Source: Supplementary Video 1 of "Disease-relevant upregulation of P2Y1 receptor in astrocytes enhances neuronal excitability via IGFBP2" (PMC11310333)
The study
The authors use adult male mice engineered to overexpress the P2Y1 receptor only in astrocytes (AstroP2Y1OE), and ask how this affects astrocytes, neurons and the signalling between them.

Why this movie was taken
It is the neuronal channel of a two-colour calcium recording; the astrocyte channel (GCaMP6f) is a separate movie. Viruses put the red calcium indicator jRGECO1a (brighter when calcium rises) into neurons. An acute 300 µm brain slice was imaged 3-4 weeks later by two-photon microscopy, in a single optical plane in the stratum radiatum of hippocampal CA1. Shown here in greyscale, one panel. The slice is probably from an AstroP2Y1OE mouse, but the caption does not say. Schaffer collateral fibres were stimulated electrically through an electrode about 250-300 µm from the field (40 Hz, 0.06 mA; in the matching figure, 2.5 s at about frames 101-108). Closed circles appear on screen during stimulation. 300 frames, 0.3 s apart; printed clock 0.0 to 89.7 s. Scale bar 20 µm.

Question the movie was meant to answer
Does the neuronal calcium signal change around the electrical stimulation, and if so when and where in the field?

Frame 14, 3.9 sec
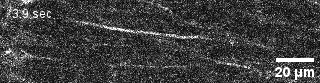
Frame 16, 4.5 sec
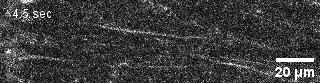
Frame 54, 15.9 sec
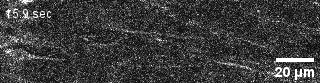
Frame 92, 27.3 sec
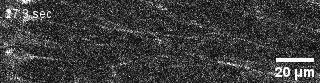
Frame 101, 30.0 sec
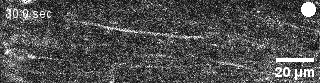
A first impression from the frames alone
A rhythmic neurite is silenced by the train, then returns at about half its rate. Seen: rises at 1.5, 6.0, 10.8, 14.7, 19.8 and 24.6 s (intervals 3.9-5.1 s), then clear events only at 57.0, 65.7, 74.7 and 82.8 s (intervals 8.1-9.0 s). Both series are fairly regular, and event size is not obviously reduced. The background predicts an evoked response, not a long reset of a spontaneous rhythm. Inference: a slow afterhyperpolarisation, depressed pacing input, or an inhibitory signal such as adenosine, possibly astrocyte-derived, could do this. Skipping of alternate events is another possibility. Caveat: the tip of this neurite also looks visible at 48.6 and 49.8 s, so the roughly 19 s gap depends on the detection threshold. Running the slower rhythm backwards from 57.0 s predicts an event close to 48.5 s.

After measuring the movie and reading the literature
A rhythmic nerve process falls silent after stimulation
In one recording, one neuronal process that flashed with calcium about every 4.6 seconds showed no flash for about 19 seconds after a 7.5-second electrical train, then flashed about every 8.6 seconds; whether the train caused this is untested.

What is missing comes first: no unstimulated recording, repeat train, second slice or drug test is available, so neither cause nor mechanism can be tested. The other movies are channels of the same recording. All that follows rests on one neurite and one train.

That neurite, crossing the top edge of the field, behaves much as the first reader described. It gives sharp calcium transients every 4.6 s, with a doublet at the last, stays bright throughout the train, gives no detectable transient from about 40 s to 57.0 s, then fires four times at 8.6 s intervals. All five short intervals precede all three long ones (p=0.018). Simple rate tests are weaker, p=0.039 and 0.063, with windows chosen afterwards, and at the later rate an empty 17.7 s would not be rare in a memoryless process (0.12).

The silence itself withstands checks. No gap frame matches the event template better than blank tissue does, and injected events as small as the weakest later one exceeded the gap maximum in 41 of 43 positions. Puncta beside the neurite are no less crisp in the gap than later, when events are seen. But later events are 36% smaller, contrary to the reader, and the puncta lose about a quarter of their contrast across the recording, so part of that loss may be optical. The train lasted about 7.5 s, matching the paper's 300-pulse condition.

The best reading is that the cell was driven hard and then held down by its own slow afterhyperpolarisation, which in CA1 pyramidal cells lasts up to 20 s, or 25-30 s with the sodium pump, after 150 spikes. Silence followed by slow recovery is established in CA1 in vivo, and shorter Schaffer collateral trains give shorter silences. Against it, cell type is unknown and the slowing outlasts such a hyperpolarisation.

Coincidental rundown is the main rival: two other neurites were weakening before the train, and one fired at 49.8 s, so the silence is not shared across the field. An astrocyte signal is possible, but astrocyte calcium is back at baseline 11-15 s before the neurite resumes, and published astrocyte inhibition is slower. Strict skipping fits poorly.

The paper plots averages; its overlaid somatic traces show transients before and after trains but do not let single cells be followed. I rate this a real observation, probably a single example of a known phenomenon, with its cause unproven.

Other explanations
1. Rundown or spontaneous rate drift coinciding with the train, about 23%. For: n=1; no unstimulated run; G amplitudes fall 51, 41, 19 before the train and D's last clear event is at 18.9 s; local optical contrast falls throughout; marginal statistics with a window chosen after seeing the data. Against: edge neurite regular and undiminished until 24.9 s. Test needed: unstimulated 90 s recording.

2. Adenosine or another inhibitory signal, possibly astrocyte-derived, about 14%. For: large astrocyte response peaking at 32.4 s; astrocyte ATP acting through A1 lowers CA1 pyramidal firing. Against: astrocyte calcium is back within 2 SD of baseline by 42.0 s near the neurite and 45.9 s field-wide, 11-15 s before the neurite resumes; the published effect peaks at minutes. Test needed: A1 and P2Y1 blockers.

3. Depressed synaptic or network drive, or GABA(B), about 8%. Not separable here; whether the rhythm needs synaptic input is unknown.

4. Strict skipping of alternate events, about 2%. Later events fall 1.88, 3.83 and 5.58 old periods after 57.0 s, nothing stands out at three midpoints (65-66 against about 60), and the event predicted at 48.4 s is absent.

5. Focus or drift artefact as cause of the silence, about 3%. Drift costs 4-8% and puncta contrast in the gap (92-95) is not below the later 85-91. As a partial cause of the smaller events it is likely, since puncta contrast fell by about a quarter from the pre-train to the late period.

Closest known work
Nearest: PMC9226389 (opened, passages). Rat CA1 in vivo, 1 min of 100 Hz antidromic alveus stimulation; silent period 21.9 +/- 22.9 s in 104 pyramidal cells and 11.2 +/- 8.9 s in 66 interneurons, rate recovery 172.8 and 45.6 s. Same: complete silence of similar length, then reduced rate that recovers slowly. Differs: antidromic, longer and faster train, electrical units in vivo. Left as new: only one calcium-imaged neurite in a slice with a regular multi-second rhythm, paused and slowed after a Schaffer collateral train.

PMC6651985 (opened, passages): 0.5 s Schaffer collateral trains in rat CA1 in vivo, interneuron silent periods about 0.3-1.1 s. Same pathway; much shorter train and silence.

PMC8730529 (opened, passages): review; CA1 sAHP up to 20 s, pump phase 25-30 s after 150 spikes. Supplies timescale and mechanism; no paused rhythm in imaging.

PMC5290168 (opened, passages): stimulating CA1 astrocytes lowers pyramidal firing through A1/GIRK and raises firing of CCK interneurons through P2Y1. Supports the astrocyte rival; minutes-long, no afferent train.

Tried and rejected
Right-edge neurites (tip y30, y67, top-right corner, y54) did not carry the rhythm. Neurite D (x236-276) looked like a second rhythmic process that stops after the train, but 5 events pass 3 SD, only 2 pass 3.5 SD, and it fades from 18.9 s. A field-wide detector gave 15 components before, 0 in the gap and 2 after, but several belong to one event, it missed G's 49.8 s event, and a sign-inverted control gave 25 components at the lower threshold, so its counts are not used. A suspected event at 48.6-49.8 s failed the matched filter. My earlier statement that nearby puncta fade only about 11% (mean brightness) understated the optical change; puncta contrast falls more.

